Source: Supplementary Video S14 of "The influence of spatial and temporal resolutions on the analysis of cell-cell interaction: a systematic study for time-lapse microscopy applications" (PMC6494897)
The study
The authors use simulated videos and real microfluidic co-cultures to ask how pixel size and frame rate affect automatic cell tracking and the measures of motility and cell-cell interaction derived from it.

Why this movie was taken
It is one of seven cropped regions (S12-S18) from the "comparative" (treated) experiment; six others (S6-S11) are the control. The text does not name the treatment. Unlabelled human BT474 cells (HER2+ breast cancer line) and PBMCs (blood immune cells from healthy donors) are mixed about 1:10 in a 3D collagen I gel. Transmitted light, no fluorescent marker, single panel. Each crop is centred on one target cancer cell. Images were taken every 20 s for 3 h, which fits the 541 frames, although only about half of the frames are distinct, so the true interval is unsure. Scale 0.454 µm per pixel (field about 137 µm wide). No clock or scale bar.

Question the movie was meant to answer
How do immune cells move around the central target cell, and do any interact with it, and for how long?

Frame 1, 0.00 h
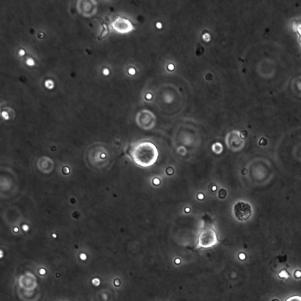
The system is a small tumour–immune encounter: BT474 breast cancer cells share a collagen I gel with PBMCs, a mix mainly of T, B and NK lymphocytes and monocytes. In other work, such immune cells crawl by actin-driven shape change, squeezing between fibres, and either brush past a tumour cell or stop and form a lasting contact, sometimes to kill it. HER2 could let an antibody recruit NK cells, but the treatment here is unnamed. The movie will test who approaches the central cell and for how long.

At the start, the target is rounded and strongly refractile, suggesting an intact membrane. A thin, irregular structure lies against its left flank, either its own protrusion or an immune cell already touching it. Two small round cells sit just below without touching. Most small bodies are compact and round, as resting lymphocytes would be, though at the stated scale many measure only 3–4 µm, so some may be fragments or the scale may be off. Two larger angular cells, above and below right of the target, look spread and possibly motile. A dark, granular cell to the lower right has lost its refractility and is probably dying or dead. Ringed cells lie at other gel depths, so apparent overlap need not mean contact.

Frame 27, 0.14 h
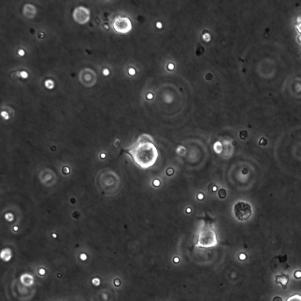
An immune cell has probably crawled up to the target. The ringed cell above it advanced step by step, roughly 9 µm at the stated scale; its outline first overlapped the target's upper edge at about 0.08 h and now caps it. Its rings have weakened against that edge, which would fit a move toward the target's depth, but overlap alone cannot prove membrane contact. The target stays put, bright and round, so there is no sign of damage. Its left-hand process persists, more clearly tapered, which favours a protrusion or a tethered fibre over a passing lymphocyte.

Many ringed cells are motile, and probably the active lymphocytes, whereas most compact bright bodies barely moved and may be quiescent, dead or debris. One cell at upper left shifted from bright to ringed as it travelled, so it was also changing depth, as expected for crawling in a 3D gel. The angular cell above the target has rounded up in place, perhaps by retracting its attachments. The dark granular cell is unchanged.

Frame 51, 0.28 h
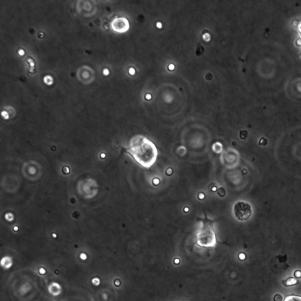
The immune cell has stayed with the target rather than brushing past, lying over or under it for most of this interval. Its cap slid inward near 0.16 h, and the target's interior became bright and mottled, about 1.6 times its starting brightness at 0.19 h. It stayed raised until a round outline bulged from the upper left shoulder at about 0.27 h. This fits one lymphocyte crossing the target's face, so the two outlines have overlapped for about 12 minutes. A bleb from the target itself could also make the shoulder bulge, but explains the earlier bright interior less well. Whether the membranes touched cannot be seen.

The target drew out into a teardrop, then a more angular oval, while staying anchored to its left-hand process. It may be pushed by its neighbour or changing its own cortical tension; its bright, continuous edge gives no sign of lysis.

Elsewhere, immune cells kept crawling without converging on the target. The ringed cell below left of it moved about 10 µm away, roughly 1.2 µm/min. Another, at lower left, skirted a stationary small body within minutes and carried on, showing what a brief encounter looks like here.

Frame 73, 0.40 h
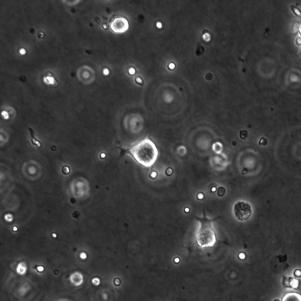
The immune cell has left the target, ending a transient encounter without visible damage. The round outline on the target's shoulder slid outward, separated by about 0.36 h and regained rings as it moved away and probably out of the target's depth. As it left, the target's interior darkened again. This rules against a bleb. Apparent contact lasted about 16 minutes from the first overlap at 0.08 h, though the two may only have overlapped at different depths. The target stays bright-edged and keeps an angular shape with its left-hand process, so its own cortical tension or matrix anchorage, rather than the neighbour's push alone, probably shapes it.

My view of the compact bodies was too broad: one above the target, still until about 0.32 h, elongated and crawled about 8 µm to rest beside another, so at least some are live cells that start and stop. At the far left, a slender cell emerged beside a stationary body and moved away at roughly 3–4 µm/min, trailing a thin tail, probably a uropod. At upper left, another elongated cell reached a round neighbour and stayed.

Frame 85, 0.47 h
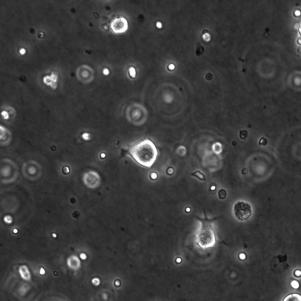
The target is again free of obvious immune contact, and its unchanged bright edge and left-hand process show no delayed damage from the earlier encounter. The cell that left it moved about 4 µm farther, mostly early on, then slowed almost to a stop nearby.

The slender cell from the far left has crawled about 23 µm toward the target's side, near 6 µm/min, faster than I estimated before. It changed repeatedly between stretched and compact, as expected for amoeboid cycles of actin-driven protrusion and rear contraction, and ended compact and slower, still about 15 µm short of the process. A ringed cell below left, probably the one I saw leaving, has also turned toward the target and sharpened, so it is nearing the target's depth. Two approaches could be chance rather than attraction.

A bright round body below right of the target stayed put until about 0.42 h, then elongated and crawled off, so more compact bodies are pausing live cells. Above the target, the recent arrival now overlaps its neighbour as one oval, perhaps in contact.

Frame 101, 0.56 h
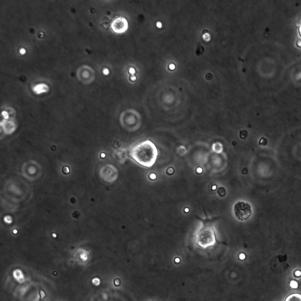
A second immune cell has reached the target's flank, this time on its left-hand process. The slender cell from the far left restarted after its pause and crawled about 18 µm, roughly 3 µm/min, slipping past a stationary small body. As it neared the process from about 0.53 h it lost its bright rounded outline, becoming a faint, irregular, granular patch that now adjoins the process. Probably it is flattening and ruffling as it probes the process or nearby matrix; a change of depth or early breakup could look similar. The target keeps its bright, continuous edge, so there is no sign of injury.

The ringed cell below left advanced about 8 µm the same way, but is still short of the target. The earlier visitor drifted only slightly.

Above the target, the merged oval has resolved into two compact bodies side by side, so they had overlapped, not fused. At lower left, a ringed cell moved over its bright neighbour, perhaps a new contact.

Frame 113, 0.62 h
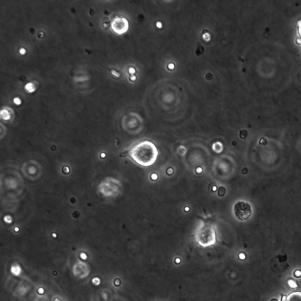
The second visit was brief: the immune cell has left the target's process, ending an apparent contact of roughly 3 minutes. From about 0.58 h the granular patch slid off the process as one body, moving about 15 µm toward the ringed cell below until the two overlapped near 0.60 h and could no longer be told apart. Such coherent movement makes early breakup unlikely and favours a live cell changing shape or depth. The pair may now be touching, or simply stacked at different depths. The ringed cell itself has turned back from the target, moving about 6 µm away, which weakens the idea of attraction.

The target rounds toward a teardrop and keeps its bright edge and now-exposed process, so this contact too left no visible injury.

Other encounters also dissolved within minutes. At lower left, the ringed cell crawled off its stationary neighbour. At upper left, one elongated body resolved into two separating cells, more probably an overlapping pair than a division. Lastly, a long-still compact cell stretched out and set off toward the paired bodies above the target.

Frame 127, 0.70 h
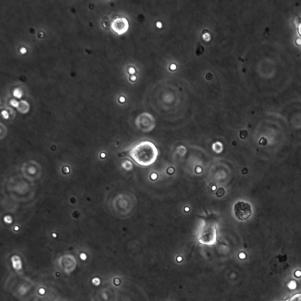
The target is getting another close approach, probably a repeat visit by the same immune cell. The two overlapping cells below it separated by 0.63 h as intact bodies, so they met for about two minutes at most. The smaller one, probably the former slender cell although identities could have swapped, turned back and crawled about 17 µm at roughly 5 µm/min. It now sits against the target's lower left edge, below the process. Its partner moved away as its rings spread, probably leaving that depth. The target's bright edge and teardrop shape are unchanged, so there is no visible injury. The first visitor slid about 6 µm along above the target, apparently without touching.

The cell heading for the paired bodies brushed past them, crawled about 12 µm toward the target, then rounded up and stopped. At the far left, a blurred cell travelled some 29 µm and sharpened as it reached a stationary body; another joined them. This could be immune cell adhesion or chance crowding.

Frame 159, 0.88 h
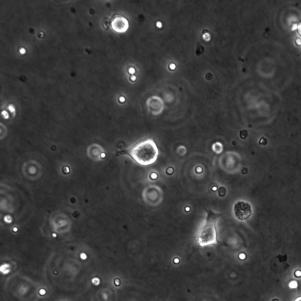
The repeat visit ended almost at once: the immune cell left the target's lower left edge by 0.73 h, within about two minutes. It crawled roughly 13 µm away and downward, turned back up, then slowed to a near stop from about 0.82 h over a stationary small body beyond the target's process. It gained rings on the way, so it probably changed depth and may overlap that body without touching.

The target stays bright-edged but has changed from a teardrop to a more angular shape with no visible immune contact, again pointing to its own cortical tension or matrix anchorage.

The ringed partner below has sharpened and crawled about 14 µm sideways beneath the target, so it did not leave that depth for good, yet it remains some 9 µm short. The first visitor moved away upward, overlapped a deeper cell for a few minutes, then separated. The far-left cluster has also loosened, favouring chance crowding over stable adhesion. So far, immune cells appear to be searching without being retained by the target.

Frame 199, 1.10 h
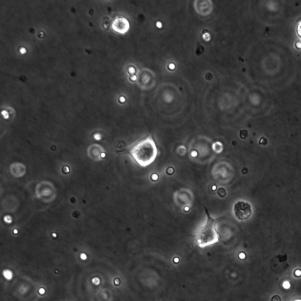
The target remains without visible immune contact, but a new immune cell is closing in. It emerged at the far left by about 1.03 h and covered some 33 µm in roughly 4 minutes, near 7–8 µm/min, the fastest crawl so far. Now compact and slightly blurred, it lies about 10 µm short of the target's process. Nearby, the repeat visitor is still parked over its small body, the longest pause of any visitor yet.

To the target's right, a compact cell flattened and elongated, crawled about 8 µm by 0.99 h, then rounded up beside another small body. This looks like one protrusion–contraction cycle. The first visitor passed over the deeper cell again and now adjoins the paired bodies, while the ringed cell below moved about 14 µm sideways and away.

The spread cell at lower right narrowed its broad upper sheet into a thin spike, probably retracting around a remaining attachment. The target keeps its bright edge and angular shape, with no visible injury.

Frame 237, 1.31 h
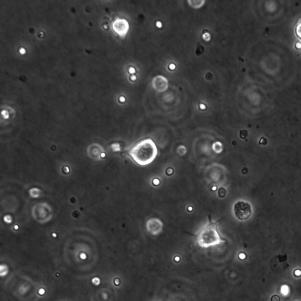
A third immune cell has now reached the target's left-hand process. The fast newcomer first rested for about 8 minutes, then restarted after 1.24 h, squeezed past the parked repeat visitor and crawled roughly 10 µm. It now overlaps the process, about 3–4 µm from the target's body. It could be gripping the process, following an anchored collagen fibre, or passing at another depth. The target's upper corner smoothed until it became a teardrop again. Its bright edge remains continuous, so there is no visible injury.

The repeat visitor stays over its small body, now nearly half an hour, so it can pause at length without engaging the target.

To the target's right, the recently rounded cell restarted, brushed past a bright neighbour and crawled about 37 µm at roughly 3.4 µm/min, flattening before rounding up again. The ringed cell below stretched out as it left a small body behind, then rounded up farther from the target. The spread cell at lower right replaced its single long spike with several short ones, probably retraction fibres or new protrusions.

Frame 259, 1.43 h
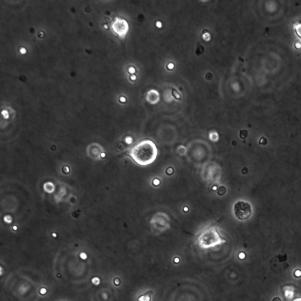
The third immune cell has not simply passed by: it has left the target's process and settled at the target's upper left shoulder. It crawled about 7 µm there within roughly two minutes, rounded up and has barely moved since about 1.35 h. This dwell of about 5 minutes is already longer than the second and repeat visits. It lies so close to the rim that contact is plausible, but a thin gap or depth difference remains possible. The target is slightly rounder and its bright edge unbroken, so no injury is visible.

Above right of the target, the cell that had just rounded up after its long crawl rested for only about 4 minutes. By 1.39 h it had flattened again and, as a spindle, crawled about 22 µm at roughly 6 µm/min, first toward the target, then veering up over a deeper cell. One lymphocyte thus cycles between polarised crawling and rounded pauses within minutes. The probable first visitor moved about 7 µm back toward the target, without reaching it. The repeat visitor stays parked. The spread cell at lower right lost its upward spike, probably by retraction.

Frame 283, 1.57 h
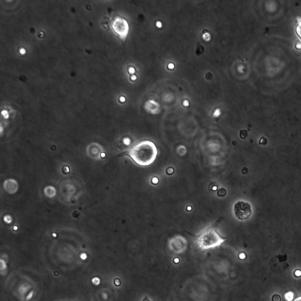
The third immune cell is holding its place at the target's upper left shoulder, now for about 13 minutes, close to the roughly 16 minutes of the first visitor's overlap. It remains compact and crept only about 1 µm outward. That is not the flattening against the target expected of a firm immune synapse, so it could be weakly attached or merely resting in the gel beside it. The target narrows a little more toward its process, and its unbroken bright edge shows no injury.

Other cells keep searching. To the target's right, a compact ringed cell wandered back and forth over about 5 µm, then from 1.52 h elongated and crawled some 9 µm upward, away from the target. Two deeper cells nearby converged until their outlines overlapped, perhaps without touching. The recent spindle rounded up and slid off its deeper neighbour, so that overlap was also transient. The probable first visitor moved about 4 µm nearer the target, still roughly 11 µm short, while the ringed cell below crawled about 12 µm to lie close to the spread cell. The repeat visitor stays parked.

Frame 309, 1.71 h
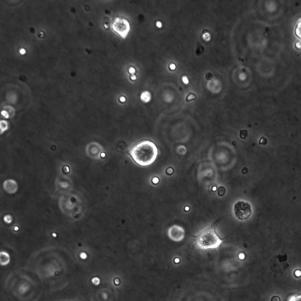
The third immune cell has ended its stay, about 15 minutes at the target's shoulder, by crossing rather than retreating. It stretched against the rim at 1.59 h, slid along the target's upper edge, partly overlapping it, and emerged ringed at the upper right by 1.62 h. It can be followed throughout, so this is one lymphocyte, covering roughly 15 µm at about 9 µm/min, the fastest sustained crawl yet. It then moved about 34 µm away, changing depth. Such ready release argues against a firm synapse. Within the same two minutes the target's left-hand process shrank to a short point and its outline tightened by about 7%, so it probably retracted or lost a tether. The passing lymphocyte may have dislodged it, but one coincidence cannot show that. The bright edge is unbroken.

On its way, the departing cell met the former spindle cell, which had been round and still for only about 7 minutes and afterwards became angular and duller, possibly starting to polarise again. The compact ringed cell from the target's right arced about 35 µm above the target. The probable first visitor backed off about 5 µm. The two deeper cells to the target's right separated, another transient overlap, while the repeat visitor stays parked.

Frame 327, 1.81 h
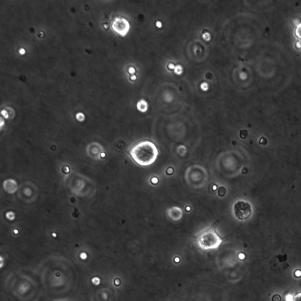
The target has no visible immune contact now. Its short point remains and its bright edge is unbroken, so the 15-minute visit has left no visible delayed damage. The third visitor, if I followed it correctly, crawled another 18 µm away and regained rings, so it was changing depth rather than returning.

The body it met has polarised: it moved about 8 µm, mostly within the first minute or two, then rounded up. Contact may have triggered this, but that cell had been crawling only minutes earlier and could have restarted alone. A second cell, paused for about an hour above left of the target, set off without a visible encounter and crawled about 21 µm outward from 1.73 h. The cell that had arced above the target came to rest against a still compact body by about 1.76 h and stayed there.

Directly above the target, a cell became two-lobed near 1.74 h, then round again about 4 µm closer. This was probably one cell squeezing through a tight collagen pore, since no second body remained; it is still 12–13 µm short. The ringed cell below left the spread cell and advanced about 9 µm toward the target. The repeat visitor remains parked, now nearly an hour.

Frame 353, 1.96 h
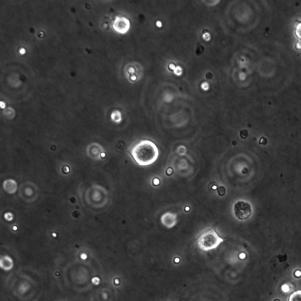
The target remains free of visible contact while immune cells search around it. The cell above it crawled about 15 µm leftward in steps, alternately stretched and round, but the gap stayed near 13 µm. It passed around the target rather than homing in, which weakens attraction as an explanation for its earlier approach.

The long-paused cell that had set off outward reversed: it slowed and gained rings, then from 1.86 h crawled about 25 µm at roughly 6 µm/min. It now overlaps the paired bodies above the target, probably at another depth. A ringed cell to the target's right narrowed into a spindle, probably while squeezing through fibres, and advanced about 8 µm before rounding up. It is still roughly 8 µm short and out of the target's plane. The ringed cell below turned about 4 µm away.

The target's point has blunted slightly, consistent with continued retraction, and its unbroken bright edge shows no injury. The repeat visitor has stayed parked for over an hour.

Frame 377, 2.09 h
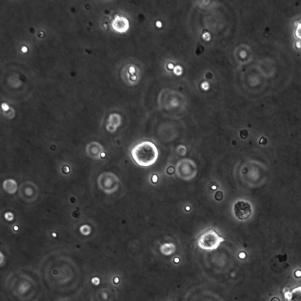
The target still has no visible immune contact, although a deeper cell is now approaching its lower left side. That cell blurred into an irregular patch near 2.00 h, then regained sharper rings and crawled about 8 µm toward the target. It probably also moved closer to the target's depth, but is still roughly 10 µm short. The compact body just below the target has stretched slightly toward it in the latest frame, too recent to call polarisation.

The cell above left moved about 4–5 µm, paused, and has been two-lobed since 2.04 h. No second cell was seen arriving, so it is probably squeezing through a tight pore or extending a large lobe, though an overlapping neighbour remains possible.

The ringed cell below crawled about 13 µm away. At lower left, a compact body covered about 16 µm by 2.02 h, then slowed and partly doubled back. The repeat visitor stays parked, and the target's bright edge shows no injury.

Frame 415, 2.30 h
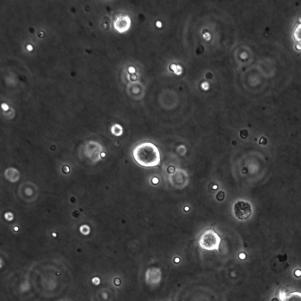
Immune cells pass close to the target without clear engagement. The deeper cell below left crawled about 12 µm upward, mostly by 2.19 h, passed roughly 6 µm from the target, then overlapped the parked repeat visitor. Only one irregular outline remains there, so the two may be stacked or one may have left; I can no longer separate them.

A ringed cell below right came within about 3 µm by 2.27 h, blurred and lost its round shape, probably by deforming or changing depth, then moved away. The target meanwhile rounded its left side and extended a lower-right corner facing this cell, and its centre has moved about 1 µm that way while nearby still bodies stayed in place. Nothing is touching its opposite side, so this looks like its own cortical remodelling or protrusion rather than a push; its edge remains bright.

The two-lobed cell became one round body, supporting a retracted lobe rather than two cells. The body below the target also rounded up, so its stretch was not sustained polarisation. Farther below, the ringed cell met a small body for a few minutes, then crawled off and blurred. Above, a deeper cell covered about 17 µm by 2.16 h and stopped.

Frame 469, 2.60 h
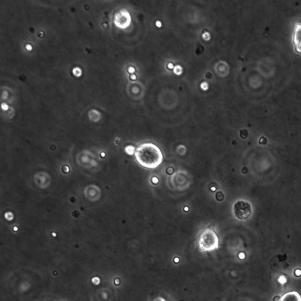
A fourth approach has probably become real contact: an immune cell now abuts the target's left flank. It is the once two-lobed cell from above left, which skirted the target within about 3 µm from 2.40 h, stretched near 2.50 h, then closed the gap by 2.55 h. Both cells are sharp at their junction, so a shared depth is more credible here than in earlier overlaps. At only about 3 minutes, though, it cannot be called a synapse. Before contact the target had already lengthened into an oval, its far edge advancing about 1 µm more and its lower-right corner smoothing by about 2.50 h, so the lymphocyte did not cause that change. The target's rim dims briefly only where the lymphocyte overlaps it, which gives no sign of injury.

The irregular outline to the left was indeed two stacked cells. They separated, overlapped again and parted over about 15 minutes before one crawled some 12 µm upward, so my "parked" visitor can no longer be identified with confidence.

At the far left, a cell travelled about 60 µm, averaging 3.4 µm/min, then slowed and sharpened. From below left, another advanced about 17 µm toward the target while changing depth, then paused.

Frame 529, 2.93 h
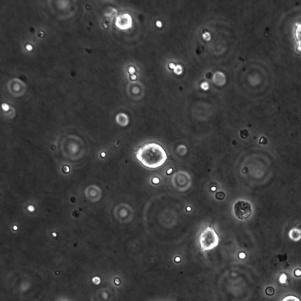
The immune cell that touched the target's left flank let go by about 2.66 h, so that contact lasted minutes, but the cell came back. As it pulled away it stretched into two parts. The main body crawled to a small faint body about 7–8 µm away and rounded up over it by 2.77 h; a dim remnant 2–3 µm across stayed within about 2 µm of the target until about 2.75 h, perhaps a slow-detaching uropod or a shed fragment. The target's left edge then withdrew about 2 µm. Because this followed release, it looks like rear retraction, not a push.

By 2.83 h the lymphocyte had reversed, and at about 2.86 h it reached the flank with a thin leading extension and merged with its outline. The target then looked like a teardrop, but the tail was the lymphocyte's own, with a thread, probably a uropod or membrane tether, running back to the small body. By 2.93 h the thread was gone, leaving a bright, blunt cap outside the target's edge. The target's interior brightened only slightly and briefly, unlike when the first visitor lay over it, which favours attachment to the flank over passage across it or uptake. No lysis is visible.

Above left, the ringed cell crawled about 11 µm by 2.66 h, then stopped well short. The long-distance traveller, after resting about 10 minutes, set off again near 2.76 h and reached the bright cell at the top by about 2.86 h. A small grey body at the target's lower right, still until then, brightened and elongated.

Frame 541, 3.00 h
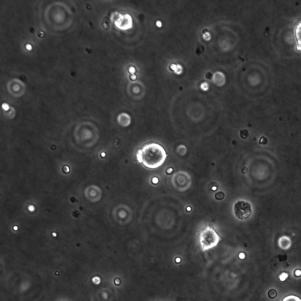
The lymphocyte is probably still attached to the target as recording ends, nearly 9 minutes after it rejoined the flank. The cap has sharpened into a bright lens, about 2–3 µm thick and 5–6 µm along the flank, outside a rounded target edge that runs continuously behind it. The same cell was a round body of about 4 µm before contact, so it has flattened against the target, as the third visitor never did. Such flattening is expected of an adhesive contact or early synapse, but without markers it does not prove one. Its outside position argues against internalisation; a bleb of the target is less likely because the lymphocyte was seen entering this spot.

Searching continued elsewhere. The deeper cell to the target's left crawled about 9 µm up and toward it, while a ringed cell at far lower right moved about 6 µm, ending with a small speck behind it, perhaps a uropod fragment. At the top, a ringed outline emerged on the far side of the bright cell by about 2.94 h and overlaps it again at the end; it is probably the recent arrival sliding around it, though depth overlap remains possible.

Over the three hours, immune cells made repeated, mostly minutes-long visits to the target, about 15–16 minutes at most, with no visible lysis. Later killing cannot be judged here.

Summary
PBMCs search a collagen gel around a BT474 cell by amoeboid crawling: they stretch, squeeze, round up and pause, usually at about 1–8 µm/min when moving. Contacts form and dissolve as cells cross the target's surroundings, often at different depths. One immune cell overlapped the target from about 0.08 to 0.36 h, brightening its interior as it passed over or under. Another probably touched its left-hand process near 0.56 h and returned around 0.70 h, each time for 2–3 minutes. A third reached the process by 1.31 h, stayed about 15 minutes at the shoulder, then slid along the target's upper edge and left by 1.62 h, as the process shrank. After nearly an hour of near misses, a fourth abutted the left flank from about 2.55 to 2.66 h, left, rejoined it near 2.86 h and flattened into a cap still present at 3.00 h. The target repeatedly switched between round, angular and teardrop shapes but kept a bright edge, interrupted at most where an immune cell overlapped it. No lysis was visible.

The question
Partly answered. Immune cells move in stop-and-go paths around the target, with reversals and passes that show no consistent homing. Probably four of them interact with it, mostly for minutes, with about 15–16 minutes the longest apparent stay. The best contact evidence is at 2.60 h, when both cells are sharp at their junction, and at 3.00 h, when the returning cell is flattened on the flank; that last contact, nearly 9 minutes, is cut off by the end of the recording. The frame at 0.56 h shows contact with the process, and 1.31 h shows the third cell arriving. Depth overlap and identity swaps limit certainty. Durations assume 20 s per frame; successive frames all differ by similar amounts, which fits that interval. In other work, most contacts of activated human NK cells with another tumour line ended in lysis during 16 h of imaging (PMC1828617), so three hours cannot exclude later killing. Judging the treatment needs all the control crops.

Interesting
First, the target lost its left-hand process at about 1.6 h, within the two minutes when the third immune cell slid past, and by 3.00 h lay about 4 µm farther from that side while nearby still bodies hardly moved. About half of this shift came between 2.1 and 2.5 h, before the fourth contact, as the far edge extended; the near edge withdrew after that cell let go. This resembles the target's own protrusion and rear retraction more than a push. I am confident of the shift and its timing, not the cause. Labelled membranes, fibre reflection imaging and target-only controls would help.

Second, rounded bodies restart abruptly after very different pauses: one lymphocyte cycled between crawling and pauses of about 4 and 7 minutes, and another set off after about an hour without a visible encounter. One restart near 1.7 h followed a meeting, but that cell had been crawling minutes earlier, so contact need not be the trigger. 3D tracking with lineage and calcium markers could compare restarts with and without contact.

Third, the dark granular cell at lower right keeps its appearance and position throughout, with no visible clearance. A similar cell persists in a control crop (Video S6), so this need not be a treatment effect. If dead, it may lack effective "eat-me" signals or nearby phagocytes. I am moderately sure it is dead. Viability dye, annexin V and a monocyte marker would test this.

